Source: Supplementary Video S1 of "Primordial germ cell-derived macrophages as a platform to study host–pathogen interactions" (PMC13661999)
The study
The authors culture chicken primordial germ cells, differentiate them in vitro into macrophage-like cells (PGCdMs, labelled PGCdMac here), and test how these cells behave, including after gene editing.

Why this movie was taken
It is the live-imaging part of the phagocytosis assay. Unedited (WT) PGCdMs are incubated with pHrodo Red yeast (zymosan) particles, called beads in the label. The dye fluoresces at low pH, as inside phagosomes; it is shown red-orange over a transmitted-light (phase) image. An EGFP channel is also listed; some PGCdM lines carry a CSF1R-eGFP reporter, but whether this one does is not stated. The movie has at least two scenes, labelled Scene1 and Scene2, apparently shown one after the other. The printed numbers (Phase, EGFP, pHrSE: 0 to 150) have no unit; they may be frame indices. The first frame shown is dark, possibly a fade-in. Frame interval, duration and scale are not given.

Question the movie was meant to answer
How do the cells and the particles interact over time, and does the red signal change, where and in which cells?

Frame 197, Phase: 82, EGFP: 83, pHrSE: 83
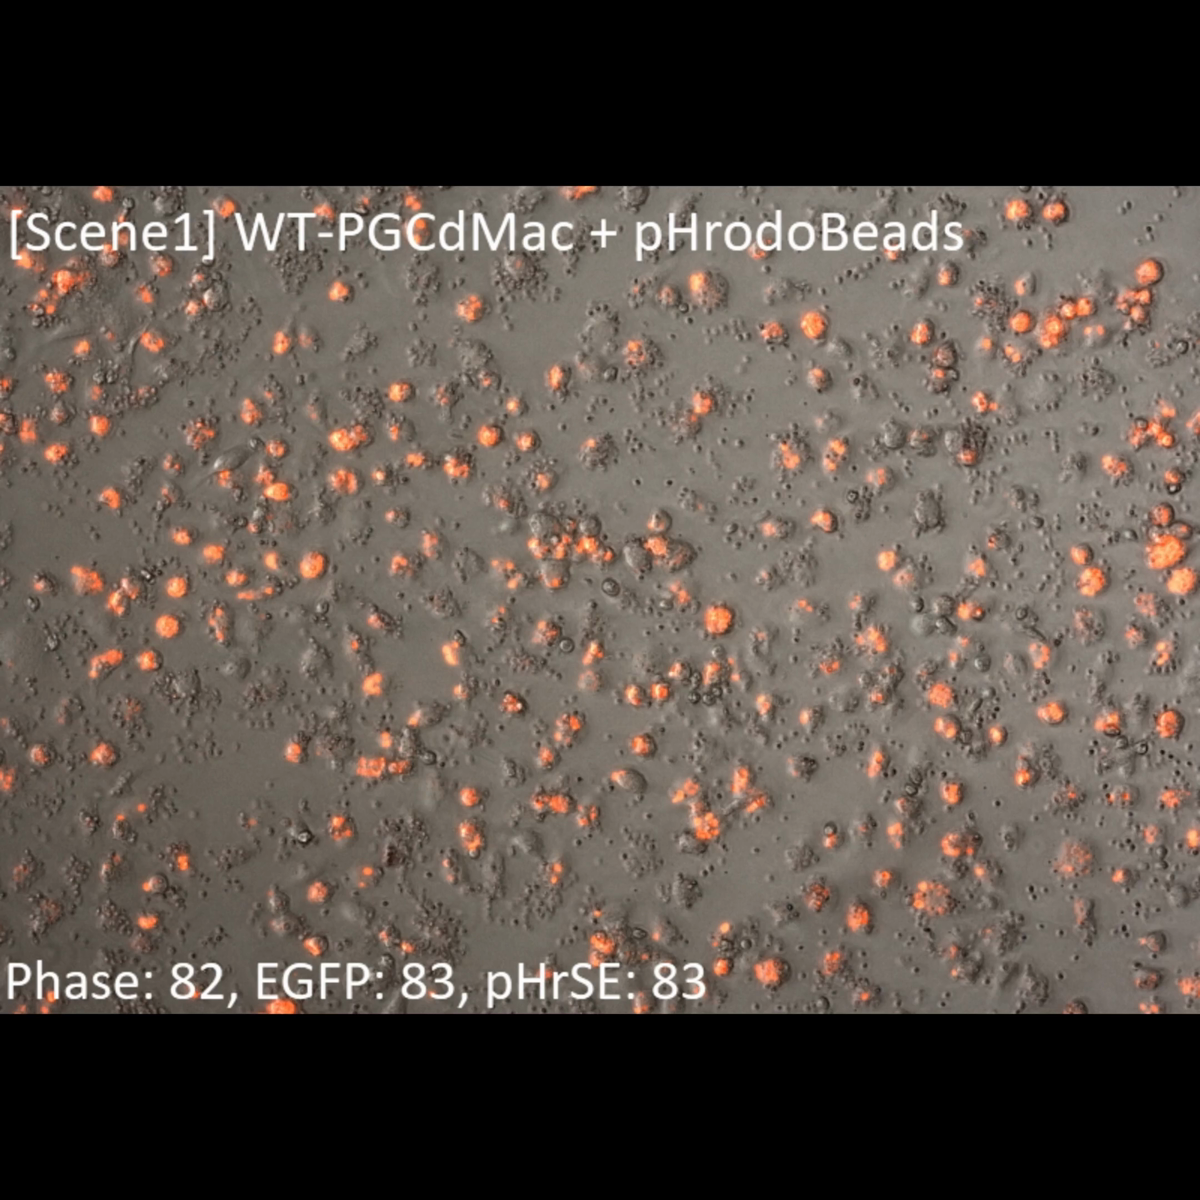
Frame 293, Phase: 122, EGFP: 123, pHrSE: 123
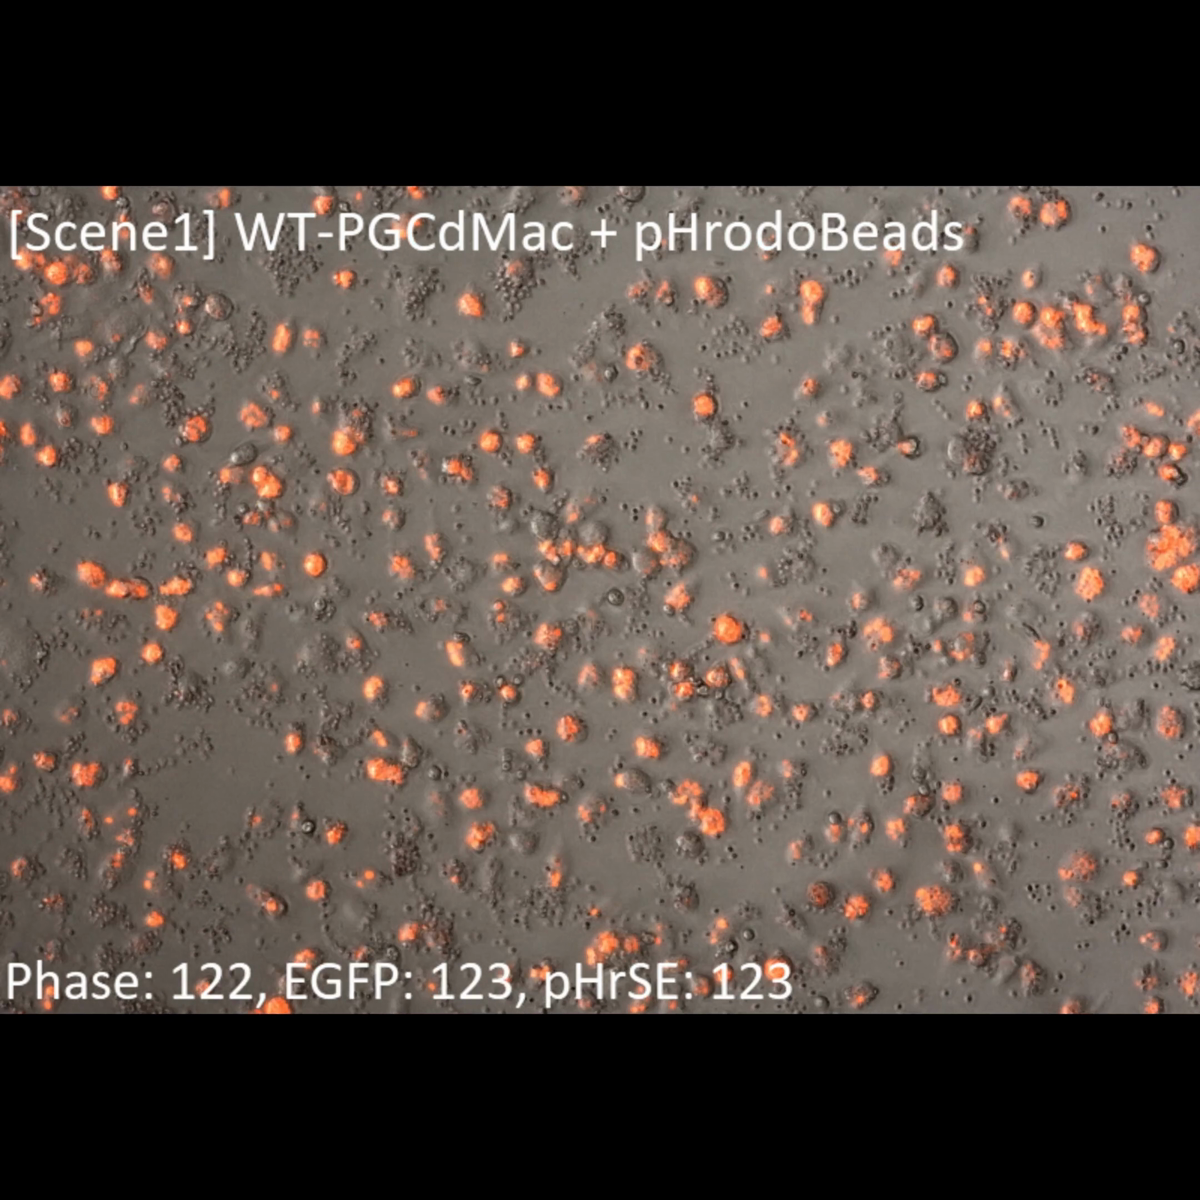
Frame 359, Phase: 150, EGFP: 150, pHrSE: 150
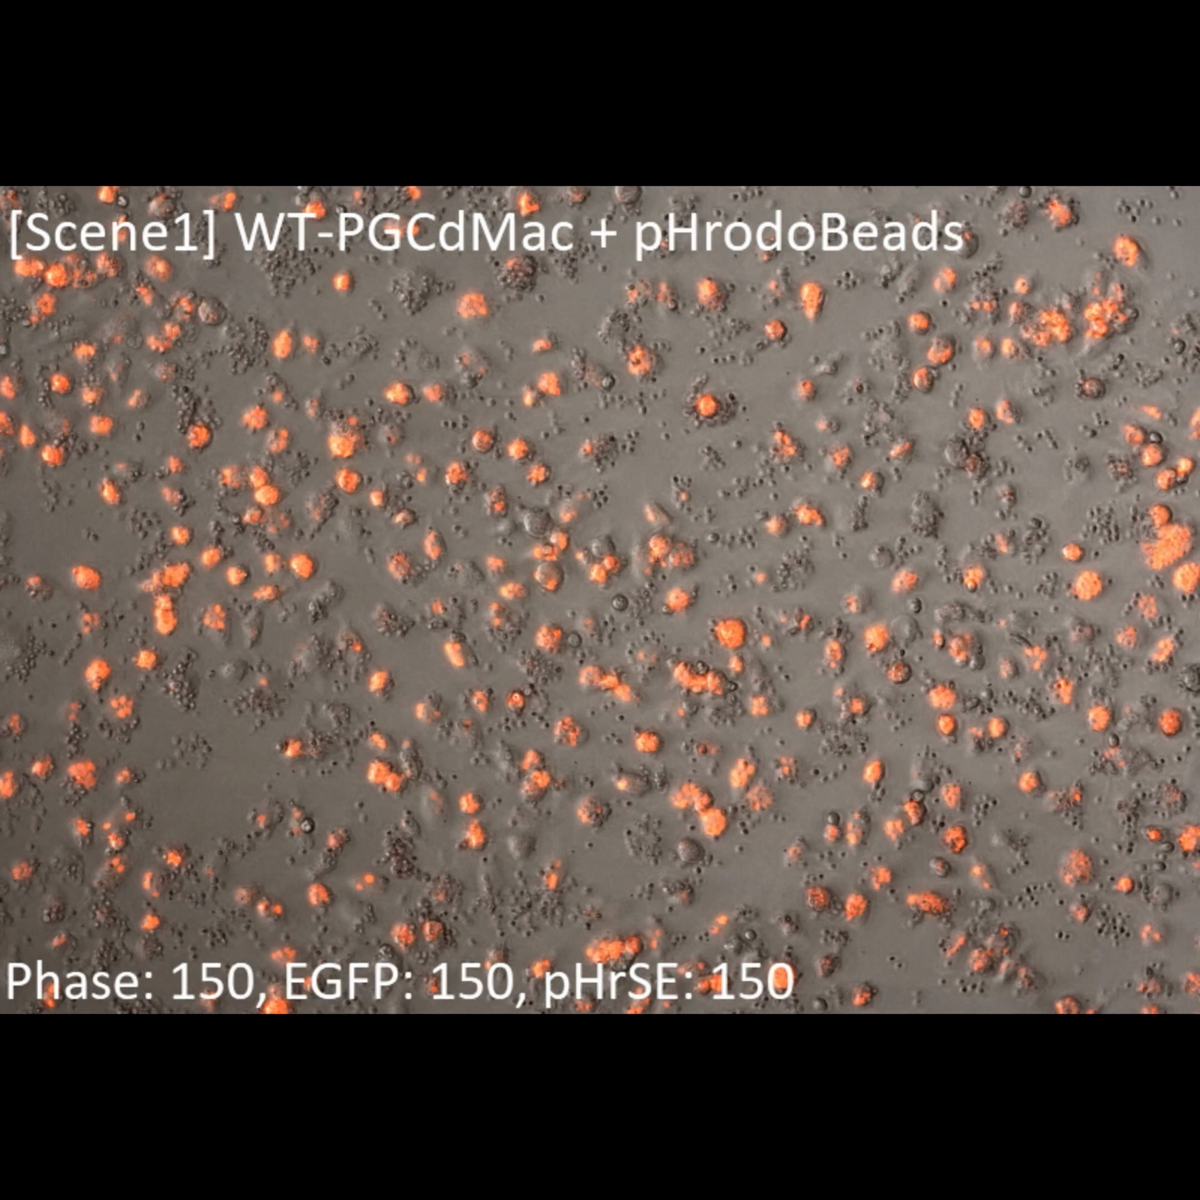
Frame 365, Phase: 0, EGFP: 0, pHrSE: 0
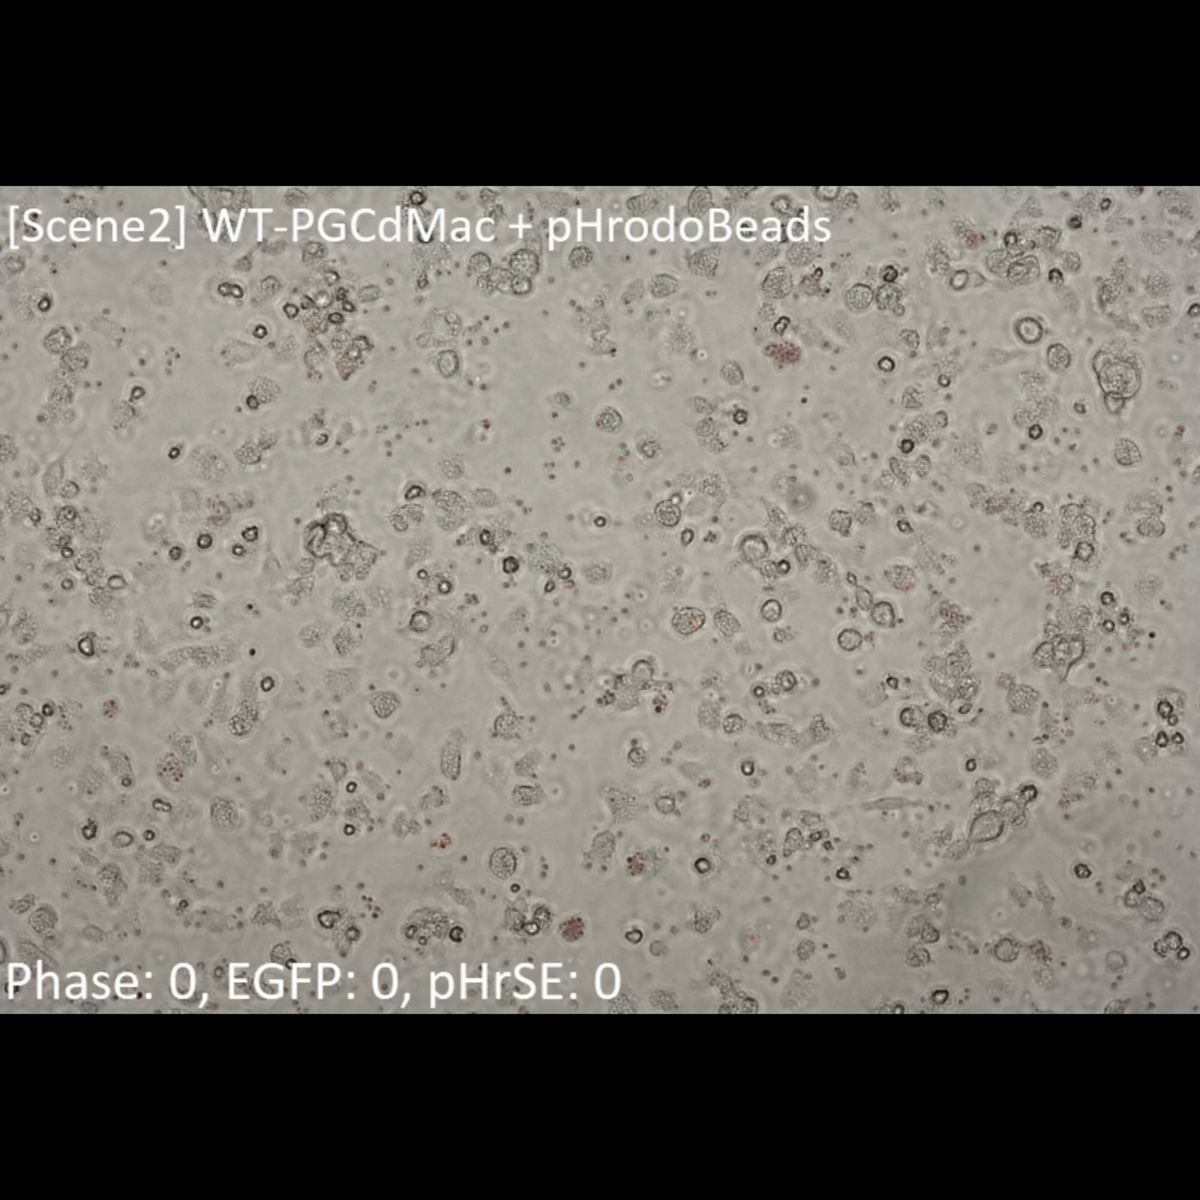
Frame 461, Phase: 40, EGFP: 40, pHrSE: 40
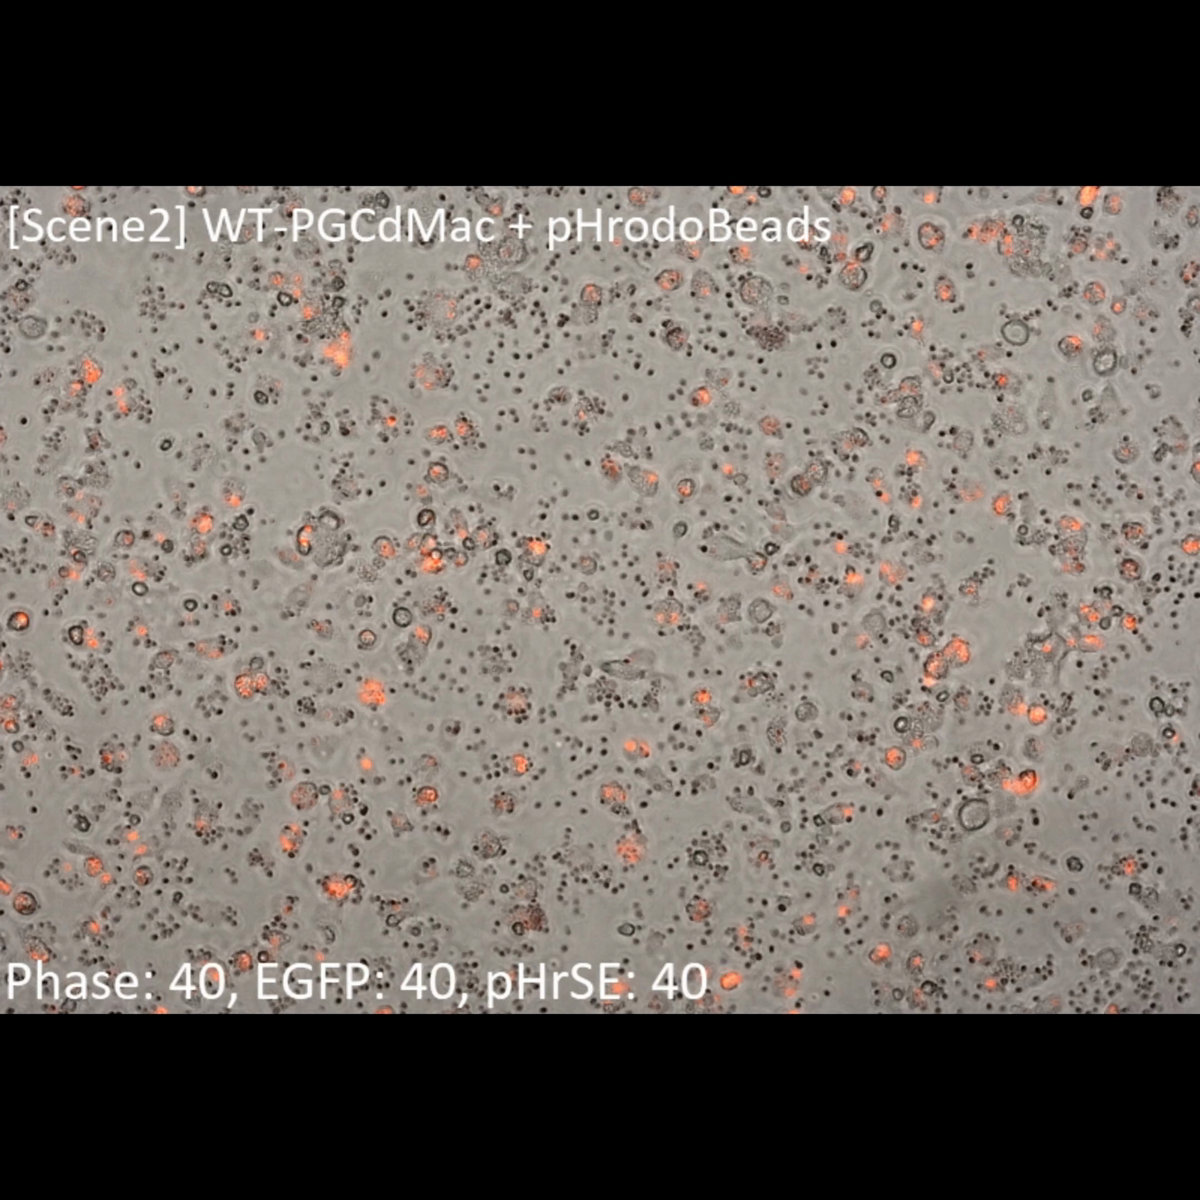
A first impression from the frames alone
Loaded cells lose acidity all-or-none and mostly late, leaving dim particles behind. Seen in frames: single cells lose most pHrodo signal within one to three pictures while touching or nearby cells stay bright. A packet of dim particles or a pale remnant remains. Nearly all cases come after count 80, once cells are well filled. Established: zymosan load can damage lysosomes and trigger lytic death in mammalian macrophages, and non-lytic expulsion of yeast has been reported in bird macrophages. Inference: either load-triggered phagosome or lysosome rupture with death, or sudden dumping of cargo by a living cell. Both would leave a dim packet, but they mean opposite things for the cell. The late timing may mark a load threshold, or simply that more loaded cells are then at risk.

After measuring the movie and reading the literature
Acid compartments in chicken macrophages go dark; some recover
In chicken macrophages loaded with yeast particles, single acid compartments sometimes lose their acid signal between two pictures while neighbours stay bright, and in about half of the cases that could be followed the signal came back, so a sudden loss does not by itself mean that the cell died.

Macrophages acidify the compartments that hold swallowed particles, and pHrodo glows only when they are acid. The first reader saw loaded cells go dark abruptly and late, leaving dim particles, and proposed rupture with death or dumping of cargo. Neither mechanism can be tested here: there is no pH-independent particle label, leak dye or unexposed control.

The abrupt darkening is real. Each scene is 61 pictures. A strict search found 25 one-picture losses in the wild-type movie. Bright neighbours in the same picture pairs kept a median 1.00 of their signal, ruling out lamp and whole-field focus changes. The Scene2 ringed cell falls from 118 to 5 and stays dark; one cell of the Scene1 pair fades over two pictures. Losses are late in wild type: 2 per 8,407 peak-pictures before count 80, 23 per 14,878 after, p=0.003, with non-independent pictures.

Loss is not terminal as a rule. Of 21 wild-type losses that could be followed, 13 regained half their signal by the automatic rule, 10 clearly in place on inspection. One Scene1 compartment reads 99, 11, 53, 108, 23, 53, 79, 88, 26. Six of the 21 stay near zero, such as the ringed cell and Scene2 x41 y339; these fit the reader's death or expulsion equally well. The brightest peaks fail least, opposite to a load threshold, but crowding biases that test.

The MyD88-knockout movie repeats the darkening: 16 losses, 8 of 12 evaluable recovering automatically, 5 clearly. Its late rise is not significant (p=0.17). Its green reporter was a weak survival test: green held in 2 of 7 compartments and fell with the red in 5, where red bleeds into the index.

I infer that the reversible events are temporary loss of acidity in a living cell. Whether terminal losses are failed repair, death or expulsion is open. Movement explains some events, and light damage may be the trigger.

The source text and legends read report bulk uptake; no figure image was available. The kind of event is known: Candida phagosomes in mouse macrophages show repeated "pH flashes" before irreversible rupture, without host lysis, ascribed to growing hyphae; yeast-locked fungus kept its acidity. S. cerevisiae lost acidity in 1 of 60 in THP-1 cells. What is left as new is the pattern with non-growing cargo in chicken cells. Decisive tests: a pH-independent particle label, a membrane-impermeant dye, a cytosolic leak marker, and varied light dose at faster sampling.

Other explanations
1. Death or irreversible lysosome/phagosome rupture (reader's first option): about 25% as the main cause overall; the best candidate for terminal cases. For: six of 21 evaluable WT events stay near zero, some leaving a packet of particles (x349 y692, x41 y339, x80 y451). Against: 10-13 of 21 recover. No death marker in WT.
2. Sudden expulsion by a living cell: about 10%. For: dim particles left behind in terminal cases. Against as a general account: red returns in place in about half. Brief opening and reclosing of a phagosome is not excluded and belongs to the leading reading.
3. Movement out of focus or under another cell: about 15%, explains some. For: two WT events had a matching rise next door, x967 y431 involved a moving cell, and three automatic WT recoveries are doubtful for this reason. Against in clear cases: the particles remain visible in place.
4. Light or dye damage as trigger: cannot be tested here; fits the late rise. It is a cause of leakage rather than an alternative to it.
5. Lamp, whole-field focus or splice artefact: rejected, neighbours 1.00.
6. Only more compartments at risk late: in WT the rate per peak-picture still rises six-fold, so not the sole cause there; unsettled in KO (p=0.17).

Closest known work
Nearest: PMC6134096 (opened; Westman 2018): Candida phagosomes in mouse RAW macrophages show 'pH flashes', up to six per phagosome, before irreversible rupture, without host lysis, ascribed to repaired tears from growing hyphae. Same: abrupt, repeated, reversible, sometimes terminal. Differs: live growing fungus, mammalian cells, 5 s sampling, calibrated pH; yeast-locked fungus kept phagosomes acid. Left as new: the same pattern, in uncalibrated pHrodo, with non-growing zymosan in chicken PGC-derived macrophages.
PMC9538179 (opened): pHrodo yeasts in THP-1; Cryptococcus phagosomes lose acidity, S. cerevisiae in 1 of 60; recovery not found in the passages read.
PMC7713255 (opened): lysosome fusion after phagosomal calcium release keeps fungal phagosomes intact.
PMC9680789 (opened): shaped silica particles rupture phagosomes locally; no blinking in the passages read.
PMC9302974 (opened): stochastic acidification between phagosomes; no in-place recovery in the passages read.
PMC7704517 (not opened, abstract start only): pHrodo zymosan uptake by chicken macrophages.

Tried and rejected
A looser detector (39 and 59 WT hits) included edge, caption and movement errors; replaced by a stricter one with caption mask and ring-compensation test. Several loose hits are visible movement (Scene2 x236 y696; Scene1 x475 y197) and were not used. Automatic recovery (13/21, 8/12) was cut to clear cases (10/21, 5/12) after inspecting the strips; this grading is mine and unblinded. Mirrored criterion: 15 abrupt appearances in WT (7 before t32), 6 in KO; not a clean null, since true recoveries and first acidification are included, but it shows that abrupt changes in either direction are of similar number. Load dependence: opposite to prediction, detector biased. Green as survival marker: informative in 2 of 7 compartments only. A green fall can be seen when KO cells meet LPS: area 0.107 to 0.010.

